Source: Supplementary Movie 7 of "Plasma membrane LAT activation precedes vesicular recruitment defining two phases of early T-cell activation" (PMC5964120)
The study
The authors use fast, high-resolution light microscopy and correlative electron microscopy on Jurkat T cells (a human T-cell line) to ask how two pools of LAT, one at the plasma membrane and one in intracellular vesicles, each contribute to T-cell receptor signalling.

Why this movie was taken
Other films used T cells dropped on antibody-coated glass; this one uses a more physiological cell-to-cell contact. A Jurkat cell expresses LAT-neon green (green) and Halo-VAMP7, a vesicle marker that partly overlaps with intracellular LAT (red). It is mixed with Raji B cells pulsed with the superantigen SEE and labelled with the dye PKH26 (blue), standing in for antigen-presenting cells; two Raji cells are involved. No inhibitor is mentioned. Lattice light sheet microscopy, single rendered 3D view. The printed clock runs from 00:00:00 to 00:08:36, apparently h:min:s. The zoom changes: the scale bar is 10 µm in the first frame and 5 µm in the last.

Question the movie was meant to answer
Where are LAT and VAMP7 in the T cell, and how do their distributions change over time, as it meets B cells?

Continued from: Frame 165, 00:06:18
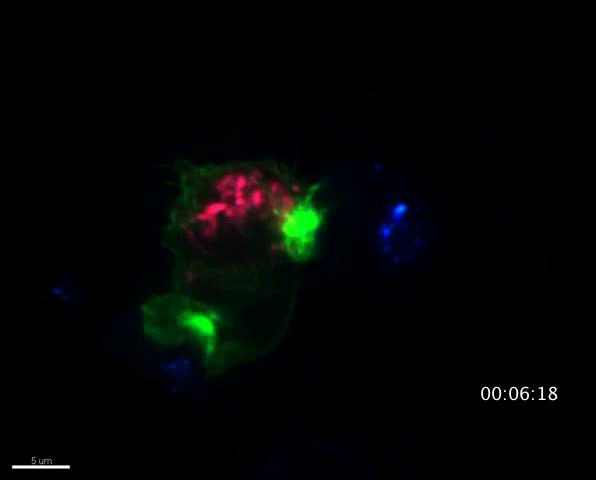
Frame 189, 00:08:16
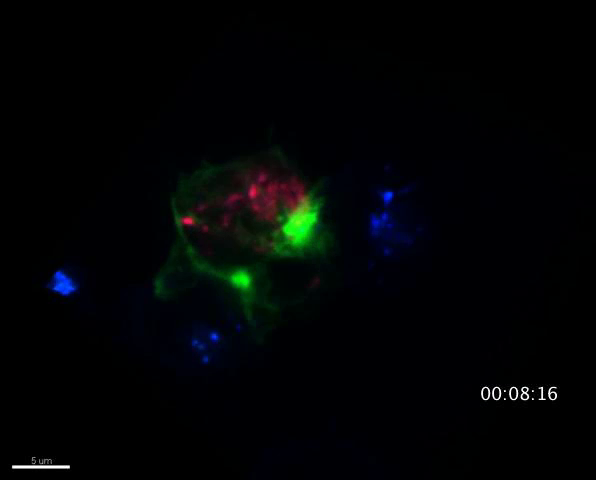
The Jurkat cell now wraps the first Raji while its VAMP7 pool shifts toward the older synapse. At the newer contact, the original flanking sheet folds back by 6:57; another LAT-bearing sheet then grows from the cell body and spreads over the Raji by 7:56, leaving LAT-lined arms on both sides of a concave interface. Actin assembly probably drives this re-spreading. The Raji moves back into the imaged volume, and its faint outline fills that concavity, so contact is well supported. LAT contracts to a 2 µm focus at the apex, so the crescent was transient.

The two LAT accumulations draw from about 12 to 7 µm apart as the T cell shortens between them, which contraction or rotation could explain.

Bright VAMP7 compartments begin to border the older core from 6:57, and the bulk pool shifts mainly between about 7:20 and 7:40: its typical distance from the core falls from about 4.5 to 3.2 µm, and VAMP7 within 3 µm rises from about a quarter to nearly half of the total. Microtubule transport or centrosome reorientation could do this; the fading VAMP7 signal and depth overlap call for caution, and fusion is not shown. That core loosens into streaks. One VAMP7 compartment instead leaves the core's base from about 7:12 and moves outward into the neighbouring lobe, staying over 6 µm from the newer focus, which still lacks visible VAMP7.

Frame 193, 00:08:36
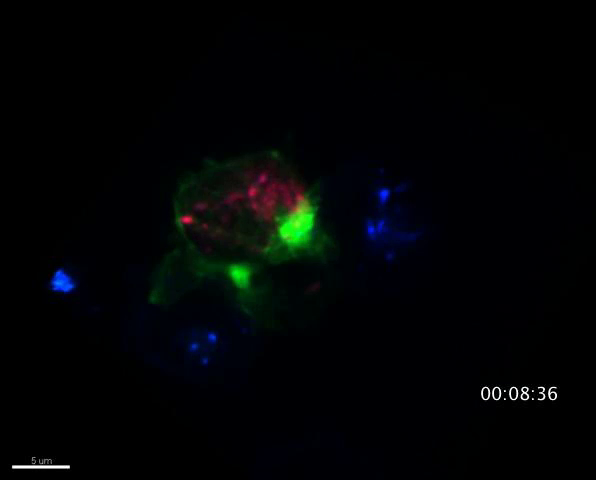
The Jurkat cell holds both LAT accumulations through the last 20 seconds while still remodelling the membrane around the first Raji. One arm of the cup broadens into a fuller arch over that Raji, its tip creeping forward about 0.5–1 µm. The opposite arm loses its sharp LAT edge and becomes a diffuse sheet, perhaps flattening or tilting. LAT at the apex changes from a round focus to a wedge pointing along the interface, which fits continued actin-driven spreading, though folds may contribute.

The older core becomes more compact again, so its loosening was temporary. Bulk VAMP7 still abuts it, about half of it within 3 µm, with a narrow zone of mixed signal at its edge. Vesicles may be docking or carrying LAT there, but depth overlap is possible, and volumes about 5 s apart are too slow to catch fusion. The newer focus still lacks visible VAMP7; the nearest dim compartments lie about 3 µm away.

Overall, LAT at the older contact became dense while most VAMP7 was still about 8 µm away, and LAT gathered at the newer contact with no visible VAMP7 arriving at all. This favours plasma-membrane LAT first and vesicles later, at least at the older contact. This film cannot show whether that LAT was phosphorylated.

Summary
In T cells generally, superantigen on a B cell engages the TCR, ZAP-70 phosphorylates LAT, and LAT assembles signalling complexes. Here the Jurkat cell starts with LAT along its surface, in a process beside the first Raji and in a broad veil on the opposite flank, with VAMP7 mostly inside, on one side of the presumed nucleus. It withdraws the process by 0:24 and gathers the veil into a LAT-rich collar against the second Raji by 0:44–0:49. The collar develops a dense core by 3:11, which widens and persists, while a sparse VAMP7 arm approaches along the cortex. From 3:51 the cell spreads new membrane onto the first Raji, where LAT concentrates by 5:34. Between about 4:00 and 5:34 the older core and the VAMP7 pool close from about 8 to 4.5 µm. The view turns at 5:44 with the clock stopped. Both accumulations persist through the turn, so neither is likely to be a single fold seen edge-on, and several apparent LAT–VAMP7 overlaps separate. Bulk VAMP7 shifts closer to the older core at about 7:20–7:40. By 7:56 the cell cups the first Raji, and both accumulations last to 8:36. Actin probably drives the spreading, but it is unlabelled.

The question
The movie answers it partly. LAT is in surface membrane and a few internal spots at 0:00, then accumulates toward both Raji cells (4:30, 5:44 and 8:36). VAMP7 stays mainly internal. A few compartments approach the older accumulation from about 1:28, but most VAMP7 is still about 8 µm away when that LAT is already dense. VAMP7 within 3 µm of the core then rises from about a tenth (4:20) to a quarter (5:34) and half (8:36), and none is seen at the newer focus. This order favours plasma-membrane LAT gathering before bulk vesicle approach. It does not exclude small or VAMP7-negative LAT vesicles, or show phosphorylation; volumes 5 s apart are too slow to catch fusion, which even 4 s frames miss (PMC7870797). Folded membrane may add to the LAT signal, since LAT also marks ruffles in the study's unstimulated cell (Supplementary Movie 3). Contact with both Rajis is well supported: their faint PKH26 outlines meet the T cell where LAT gathers, while the bright spots lie deeper inside. The first Raji is partly outside the imaged volume around 5:00–6:20.

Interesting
First, one T cell keeps LAT concentrated toward two Raji cells, while bulk VAMP7 ends beside only the older accumulation. Much of the early closing comes from the LAT core moving toward a nearly stationary pool, rather than vesicles streaming to it. Early signalling may be shared while vesicle traffic commits to one contact. I am fairly sure of the asymmetry in this cell, but not its cause. Imaging a centrosome marker and a calcium reporter in many two-contact cells would test it.

Second, the cell withdraws its process from the first Raji, which stays within about a micron, then spreads onto it about three and a half minutes later. Signalling at one contact might prime renewed probing, or the Raji may simply have shifted against it. My confidence is low. Comparing Raji cells with and without SEE, using an actin reporter, would help.

Third, LAT at the newer contact changes from focus to crescent (6:18) and back to focus at the cup's apex. This could be inward LAT transport or folding membrane. The shape change is fairly secure, its mechanism uncertain. A LAT-to-inert-membrane-marker ratio, with and without actin inhibition, could separate these.

